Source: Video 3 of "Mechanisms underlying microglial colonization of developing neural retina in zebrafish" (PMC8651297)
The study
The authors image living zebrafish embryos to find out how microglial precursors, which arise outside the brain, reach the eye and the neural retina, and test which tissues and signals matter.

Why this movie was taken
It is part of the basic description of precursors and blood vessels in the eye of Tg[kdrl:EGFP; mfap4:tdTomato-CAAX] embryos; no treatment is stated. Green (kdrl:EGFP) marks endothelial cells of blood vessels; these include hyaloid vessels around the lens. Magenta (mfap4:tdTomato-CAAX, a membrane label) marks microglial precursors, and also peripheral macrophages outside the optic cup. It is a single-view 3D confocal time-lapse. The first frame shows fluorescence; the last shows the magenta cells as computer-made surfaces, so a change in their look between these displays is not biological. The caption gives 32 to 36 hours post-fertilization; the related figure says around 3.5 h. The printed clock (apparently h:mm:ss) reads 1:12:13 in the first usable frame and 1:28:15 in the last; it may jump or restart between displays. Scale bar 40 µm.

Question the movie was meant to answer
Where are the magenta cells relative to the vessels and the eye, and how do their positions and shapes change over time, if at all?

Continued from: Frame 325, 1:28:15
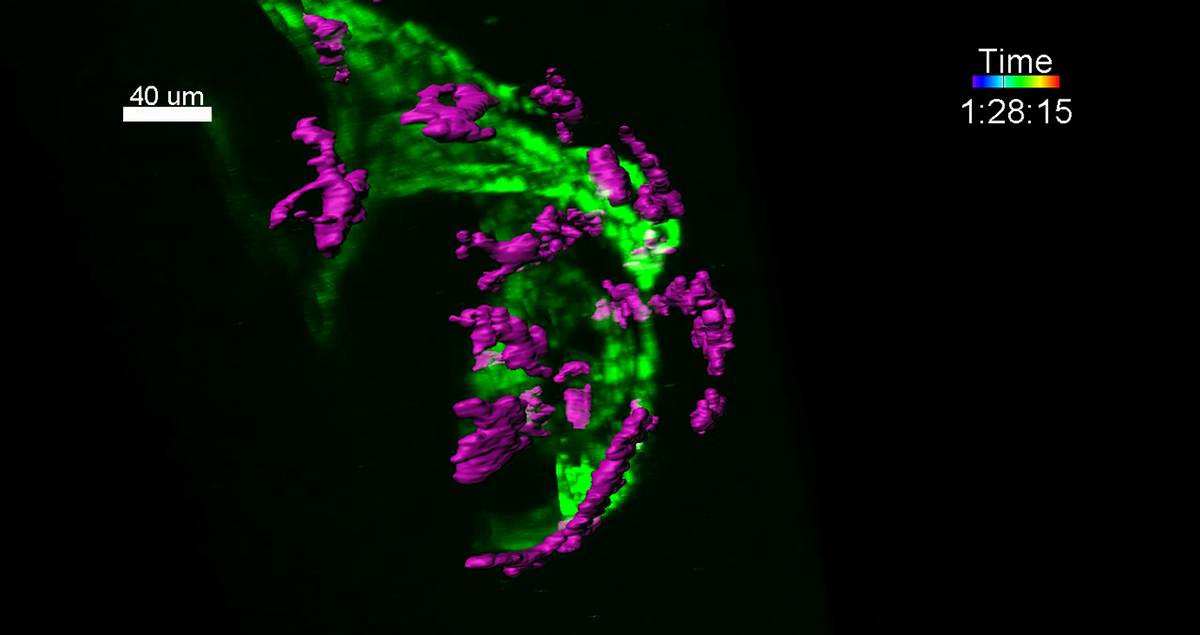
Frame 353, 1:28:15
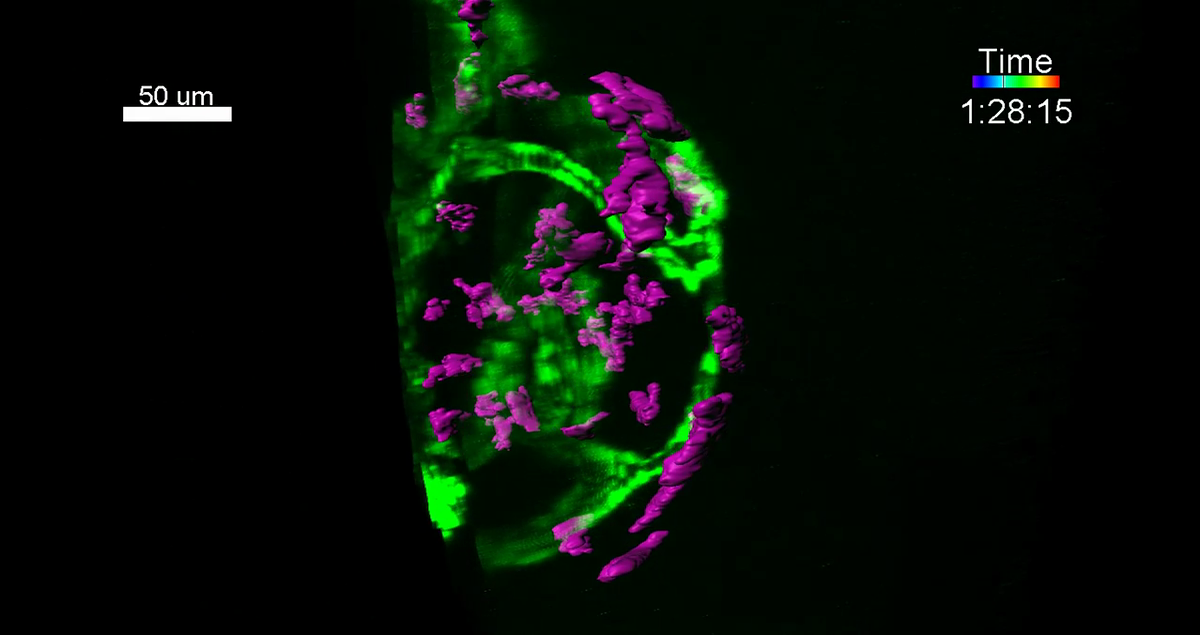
The precursors and endothelium neither crawl nor remodel, because the clock is still stopped. The eye turns until the vessels on its outer face open into a ring, with the hyaloid network at its centre.

This separates the populations better. Large lobed or branched cells that overlapped or flanked the inner eye sweep across it to the ring's edge, where one becomes a slender profile beside the ventral vessel. They are probably flattened on the outer eye surface, as peripheral macrophages would be. Many smaller bodies appear over or around the hyaloid network. The compact cell near its ventral edge stays close to it throughout, which supports hyaloid association.

Not every body inside the ring is an inner cell, however. Several that had projected beyond the outer vessels a moment ago now appear within it, because they lie on the far outer surface of the eye and the turn carries them behind the network. The dark zone between hyaloid network and ring probably includes unlabelled retina. A few cells overlap it, but depth leaves retinal entry unproven.

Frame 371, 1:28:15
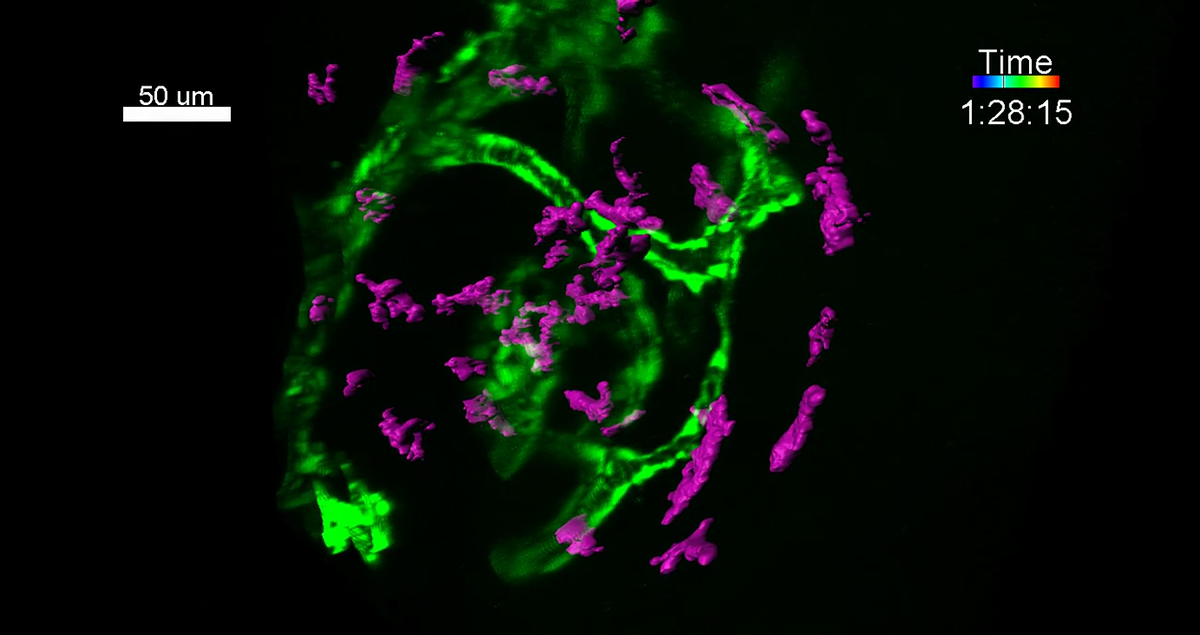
The precursors and endothelium neither crawl nor remodel, because the clock is still stopped. The turn opens the hyaloid network from a flat patch into a hollow basket, with an inner plexus and a curved vessel around the lens space.

Few cells keep their vascular partners. At the plexus's ventral edge, a small pair stays blended with endothelium while a neighbouring pair slips away. A thin cell travels with the base of the curved vessel, making it another good candidate for hyaloid association. In contrast, a branched cluster slides from the curved vessel to the plexus, so it lies at another depth and not every cell over the hyaloid network belongs to it.

One large dorsal cell swings well beyond the ring of outer vessels, strengthening its reading as a peripheral macrophage, whereas two others remain beside the end of a dorsal vessel. The slender profile beside the ventral vessel separates into two cells: one stays close to the vessel, the other lies farther out. Several small cells overlap the probable retinal zone, but entry remains unproven.

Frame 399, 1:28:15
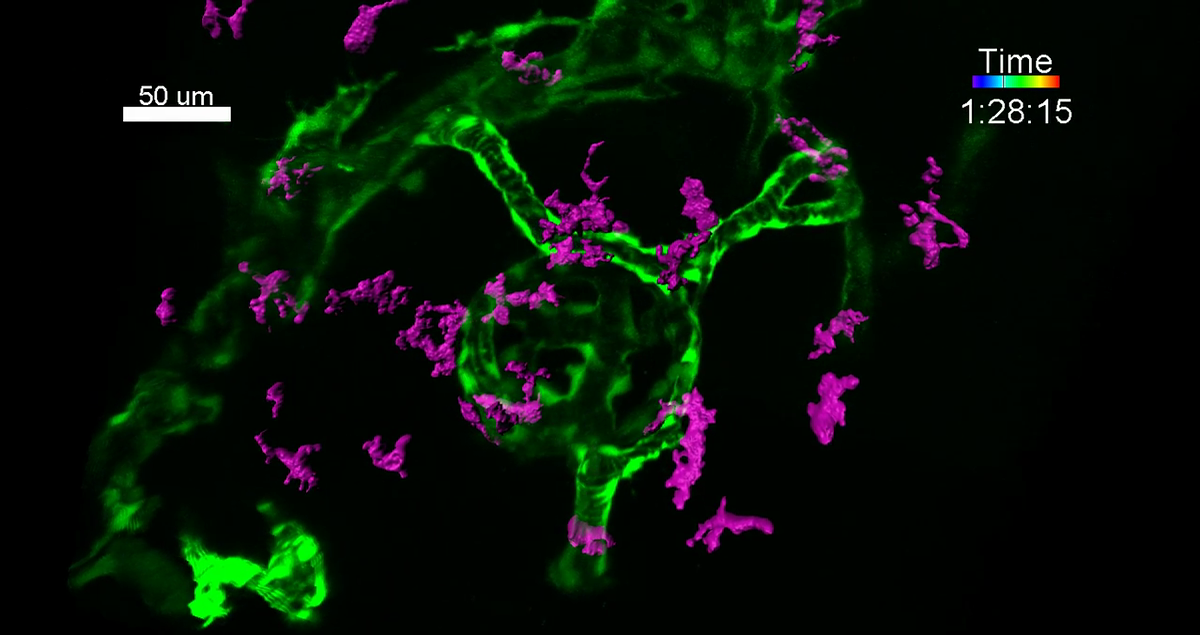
The precursors and endothelium neither crawl nor remodel, because the clock is still stopped. The eye has turned until we look at the hyaloid basket from its brain side, with the lateral vessels behind it. Those vessels, the long vertical one and the two dorsal ones, probably belong to the superficial system on the eye's outer face rather than to the hyaloid circuit. In zebrafish the hyaloid vein leaves through the optic fissure and joins that superficial system (PMC4406013), which would explain why basket and vertical vessel both run to the ventral stalk.

The ventral cell on the stalk keeps its place against the endothelium, making it one of the best candidates for perivascular association. The thin cell also stays beside the basket's ventral rim. In contrast, the branched cluster that overlapped the plexus slides to just outside the basket; it lies on the far, outer side of the eye, as peripheral macrophages would. A few small cells still overlap the basket but shift against its vessels, so their contact is uncertain.

In the probable retinal zone, one apparent cell resolves into two separate bodies, so shape alone can miscount precursors. Retinal entry remains unproven.

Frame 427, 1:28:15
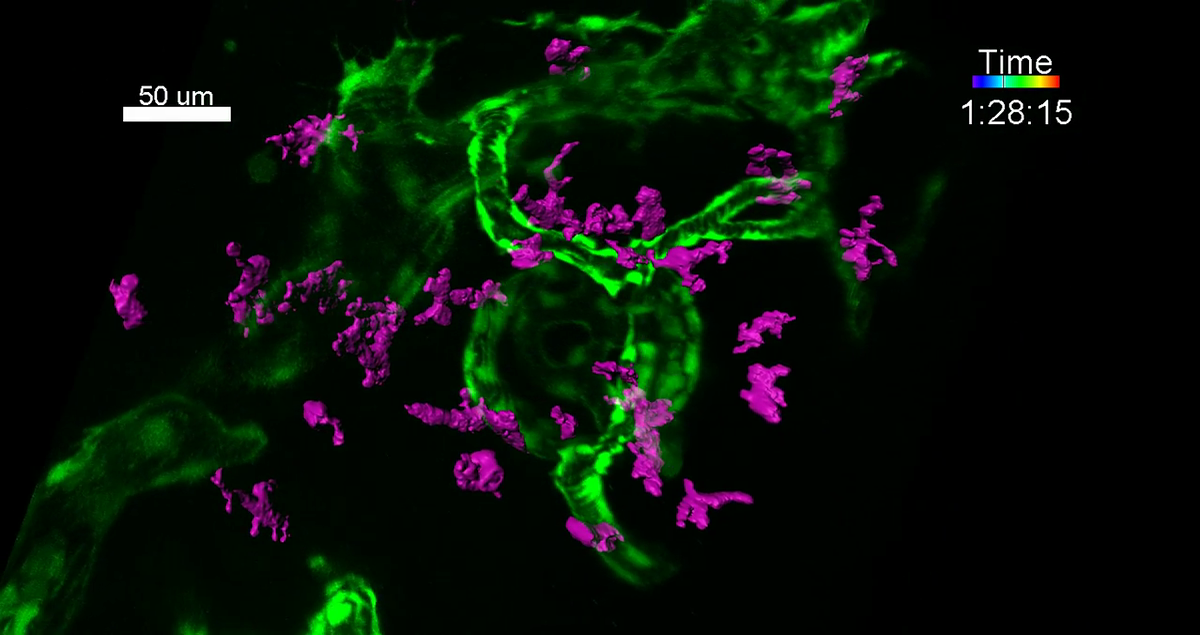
The precursors and endothelium neither crawl nor remodel, because the clock is still stopped. The turn shows that the vessel along one side of the basket actually runs across its far, outer face and continues into the ventral stalk. It is probably part of the superficial ring around the lens, which meets the hyaloid drainage at the stalk, rather than a hyaloid vessel.

The large ventral cell swings with this vessel, its upper end still overlapping the endothelium, so it joins the stalk cell as a candidate for perivascular association; its lower body projects away. The cell at the looped end of a dorsal vessel also keeps its place, while the dorsal cluster resolves into several bodies, some staying beside the vessel junction.

In contrast, a small cell slides across the basket opposite to the large cell, so they occupy opposite faces and their apparent meeting is overlap. At the basket's other side, an elongated cell and a branched one move partly outside it. They travel with the outer cells on the far face, so they are probably peripheral rather than close to the retina. Retinal entry remains unproven.

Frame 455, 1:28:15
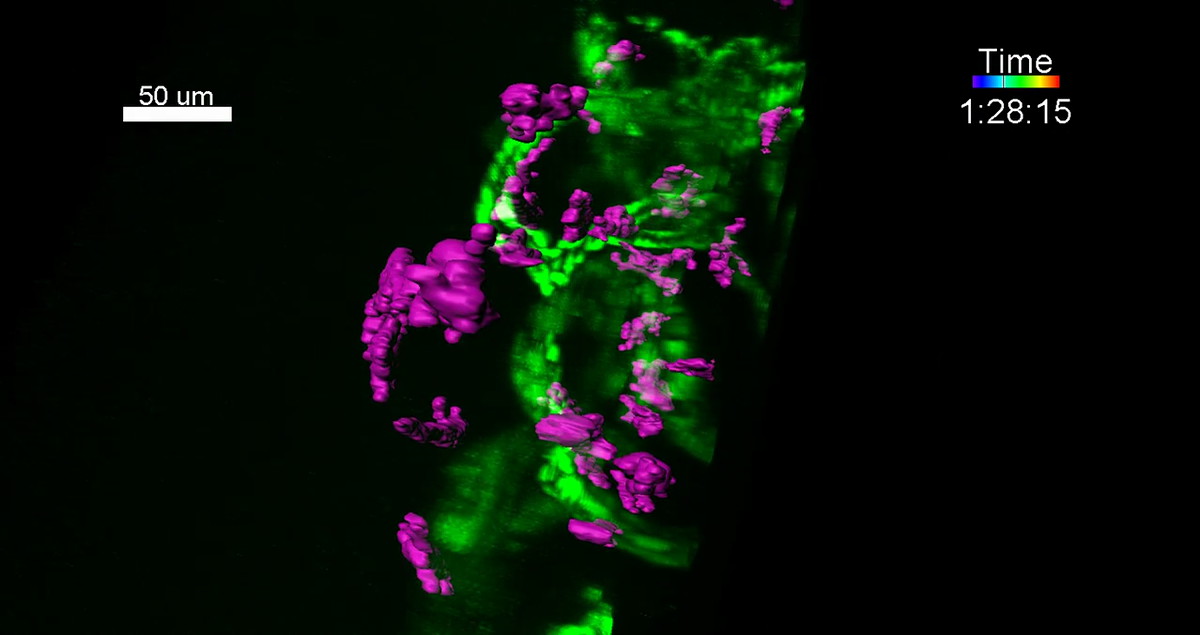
The precursors and endothelium neither crawl nor remodel, because the clock is still stopped. The eye turns to nearly side-on, separating an outer layer of cells from the hyaloid and dorsal vessels.

Several lobed and branched cells that seemed to lie beside the basket now stand outside it, most of them tens of micrometres away. They appear to swell and merge only through perspective and overlap; they probably lie on the outer eye surface, as peripheral macrophages would. A dorsal branched cell now overlaps the arching dorsal vessel but began well away from it, so this is not evidence of contact.

In contrast, the cell with a slender process inside that arch stays close to its endothelium, and the cell below it keeps beside the vessel junction. With the small stalk cell, these are the best perivascular candidates. Two pale bodies now seen against the basket's far wall are flattened cells from the opposite outer edge of the eye, carried behind the basket by the turn, so their blended look is not association. Retinal entry remains unproven.

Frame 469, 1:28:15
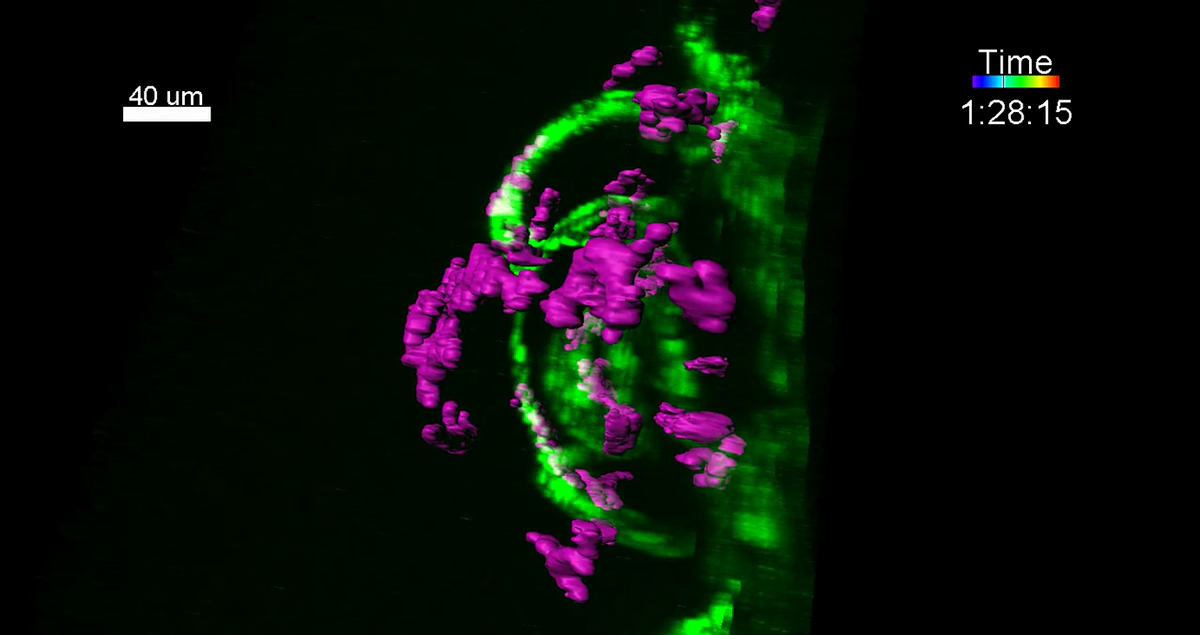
The precursors and endothelium neither crawl nor remodel, because the clock is still stopped. The eye turns until the hyaloid network appears as a nested basket, with the ventral stalk vessel arching outside it.

The turn uncovers a slender, beaded profile about 50 µm long, running along that vessel. It is the large ventral cell again, now edge-on: a flattened body lying beside the vessel on the outer side of the eye, touching or nearly touching it at places. The larger body that covered it slides roughly 70 µm away, because it is a separate cell much nearer to us. The slender dorsal cell likewise lies along its arching vessel, partly because it too is now seen on edge.

A pale, elongated cell over the inner plexus also looks blended with endothelium. It has been carried there from the outer edge of the eye, so it probably shows through the network from behind and is not hyaloid-associated. The large lobed mass separates into at least two bodies and sweeps across the basket, as a layer nearer the viewer would, consistent with peripheral macrophages. Retinal entry remains unproven.

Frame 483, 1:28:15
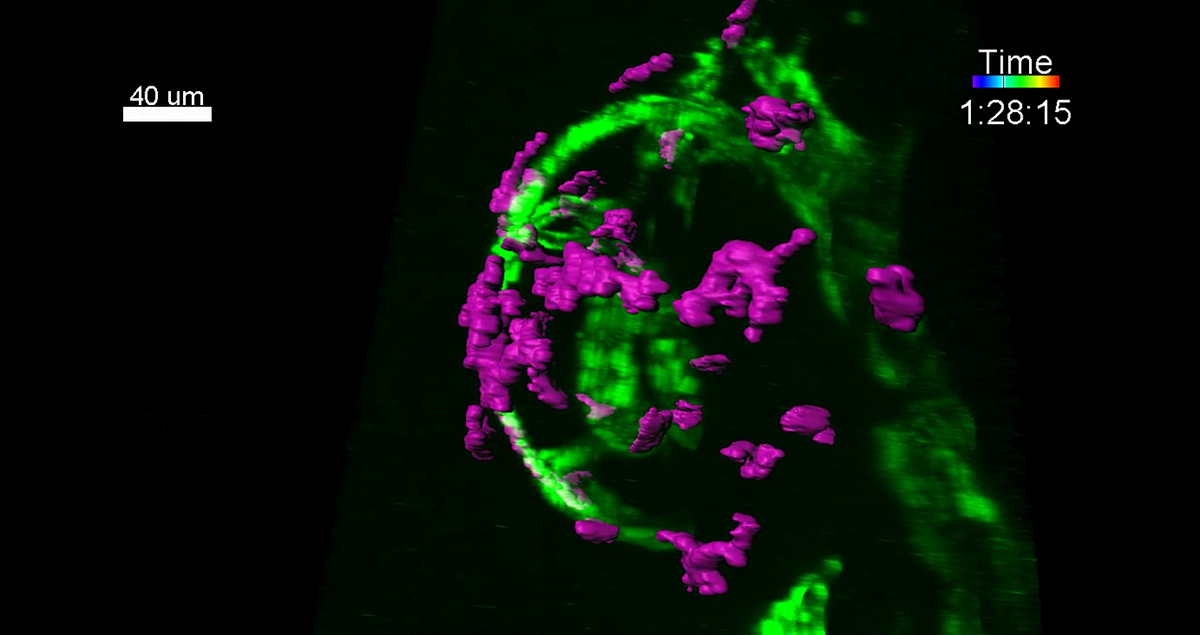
The precursors and endothelium neither crawl nor remodel, because the clock is still stopped. The turn exposes a short branch linking the ventral stalk vessel to the inner plexus. In zebrafish the hyaloid vein drains out through the fissure into the superficial vessels (PMC4406013), so this is probably where the hyaloid basket joins the outer circuit.

The beaded, edge-on ventral cell stays along the stalk vessel throughout, so it remains a perivascular candidate on its outer side. The slender dorsal profile now sits mostly along its vessel's outer edge, still close and partly blended, probably on that vessel's outer face.

In contrast, the elongated body over the plexus slides into the dark gap beside it, confirming that it was an outer cell seen through the network. A small patch stays blended near the plexus's lower edge; this is a separate, thin cell and a better hyaloid candidate.

The large lobed cells sweep off the basket, as expected of peripheral macrophages in a nearer layer, while the outer chain comes to overlap the stalk vessel only through the turn. The branched ventral cell resolves into two bodies. Retinal entry remains unproven.

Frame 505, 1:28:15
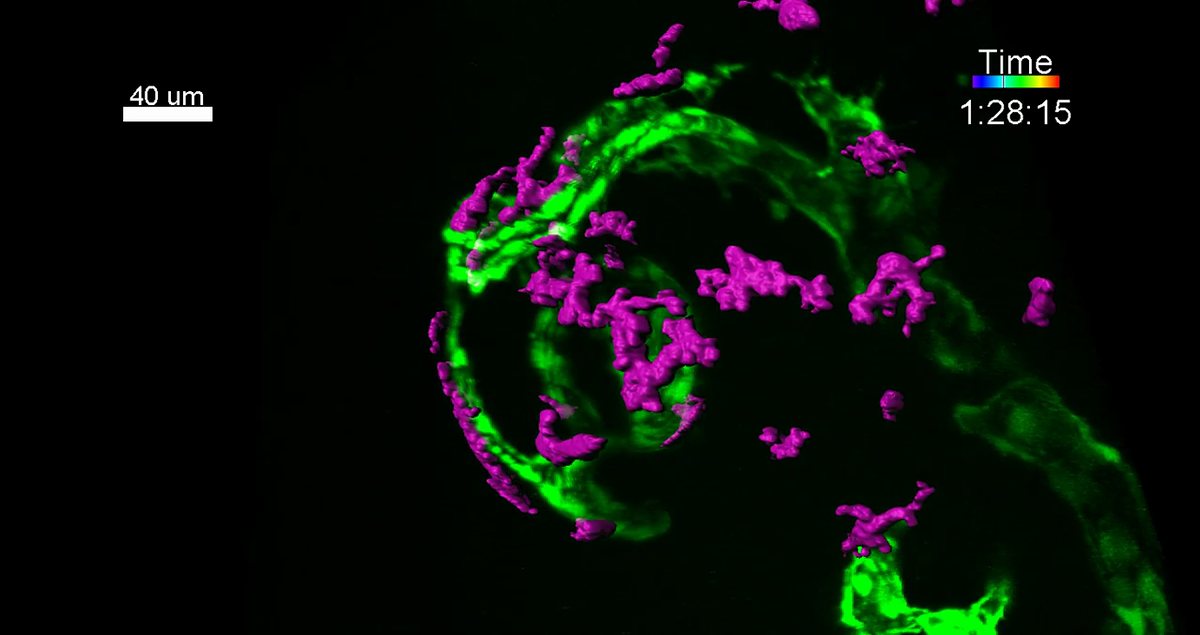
The precursors and endothelium neither crawl nor remodel, because the clock is still stopped. The turn opens the inner plexus from a solid patch into a ring with a hollow centre, as expected if hyaloid vessels wrap the lens.

Two small cells keep their places on the ring's ventral part, each partly blended with endothelium, and are now the best hyaloid candidates. The compact cell at the stalk vessel's ventral end also stays beside it. A beaded chain, probably the profile I described as blended with the stalk vessel throughout, now runs mostly along its outer edge, so it more likely lies on or just outside the outer face.

In contrast, the chain that covered the stalk vessel slides across to the inner ring, and the large lobed cells sweep well clear of the basket, consistent with a nearer, peripheral layer. The ventral branched cell meets a vessel outside the eye only through the turn. Retinal entry remains unproven.

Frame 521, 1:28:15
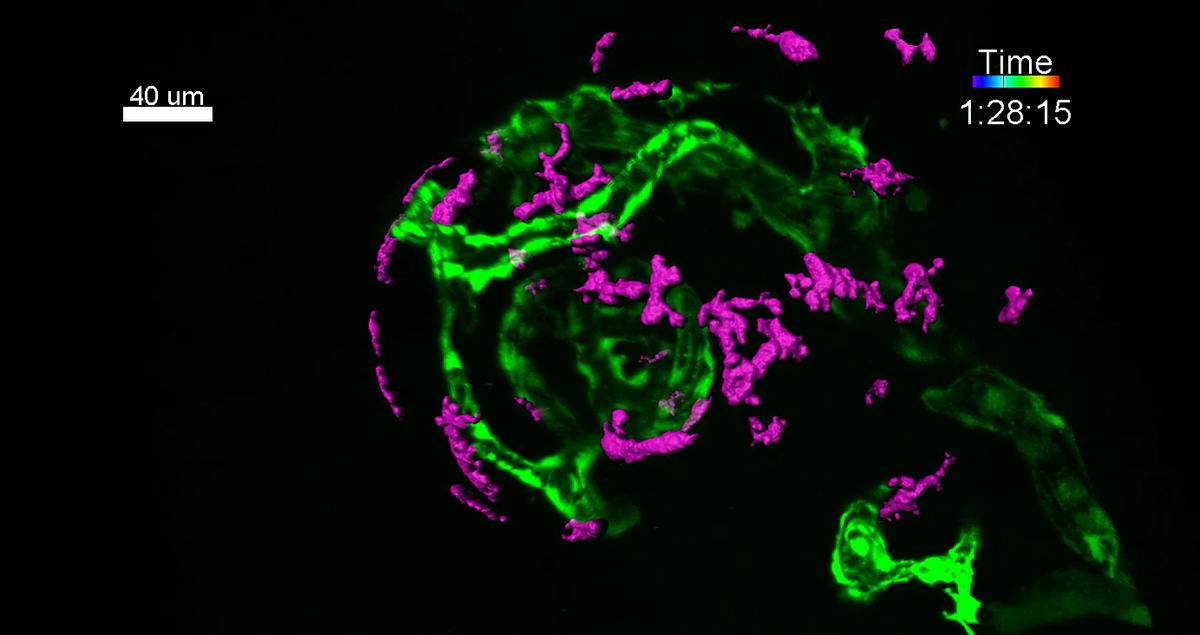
The precursors and endothelium neither crawl nor remodel, because the clock is still stopped. The turn carries a lobed chain about 45 µm off the inner plexus, uncovering a rounded basket with a small vascular loop near its centre, probably part of the capillary network around the lens.

The two small cells on the basket's ventral part keep their places on its opposite sides, still partly blended with endothelium, so they remain the best hyaloid candidates. The turn also reveals a tiny blended body beside one of them and a thin one near the central loop. The compact cell stays beside the stalk vessel's ventral end.

In contrast, the beaded chain resolves into several bodies. Some now stand about 30 µm outside the stalk vessel, probably along the outer eye surface, while a branched one overlaps it, so I was wrong to place the whole chain on or just outside the vessel's outer face. A cell that was clear of the dorsal vessel now blends with it, showing that blending alone cannot prove contact. Retinal entry remains unproven.

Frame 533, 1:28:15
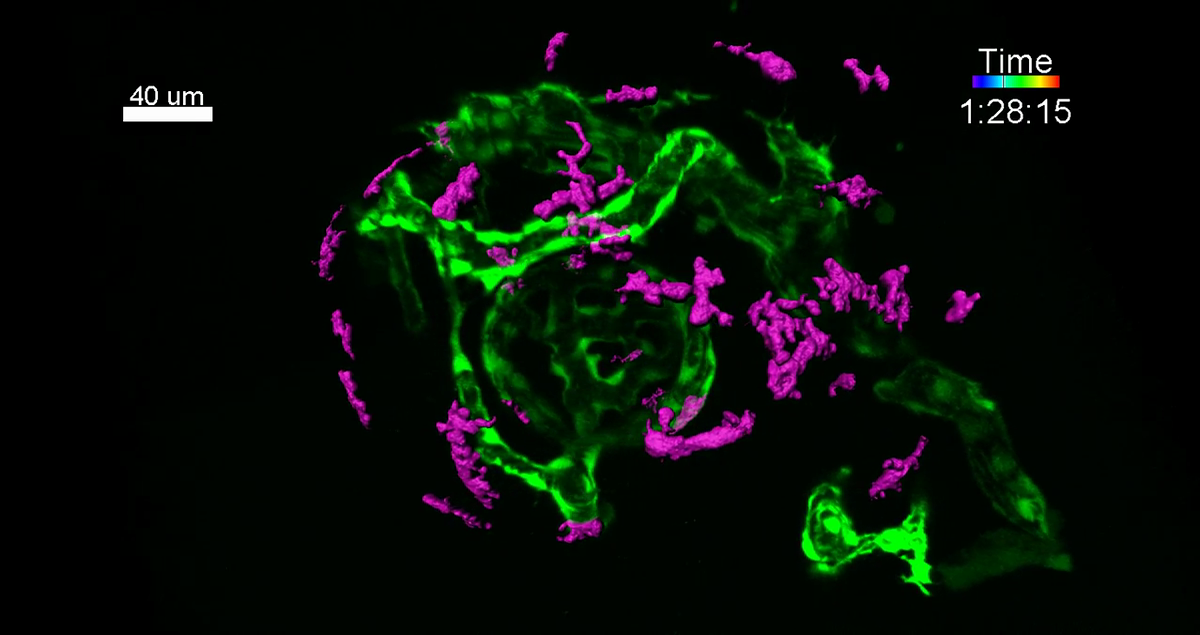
The precursors and endothelium neither crawl nor remodel, because the clock is still stopped. The turn opens the central vascular loop into a clearer meshwork, supporting a capillary basket around the lens.

The blended cell on the basket's ventral wall keeps its place, and the small one on the opposite side moves with the network, so both remain the best hyaloid candidates. The thin cell stays by the central loop, adding a third, but the tiny body slips about 10 µm off its neighbour, weakening its case. The compact cell stays at the stalk vessel's ventral end, and the branched one still overlaps that vessel, so both remain perivascular candidates.

In contrast, the long ventral cell slides about 25 µm across the basket and appears to join a small body only by overlap. The outer chain now stands about 50 µm from the stalk vessel in an arc, strengthening the peripheral-macrophage reading. A dorsal cell that overlapped a vessel end also separates from it. Retinal entry remains unproven.

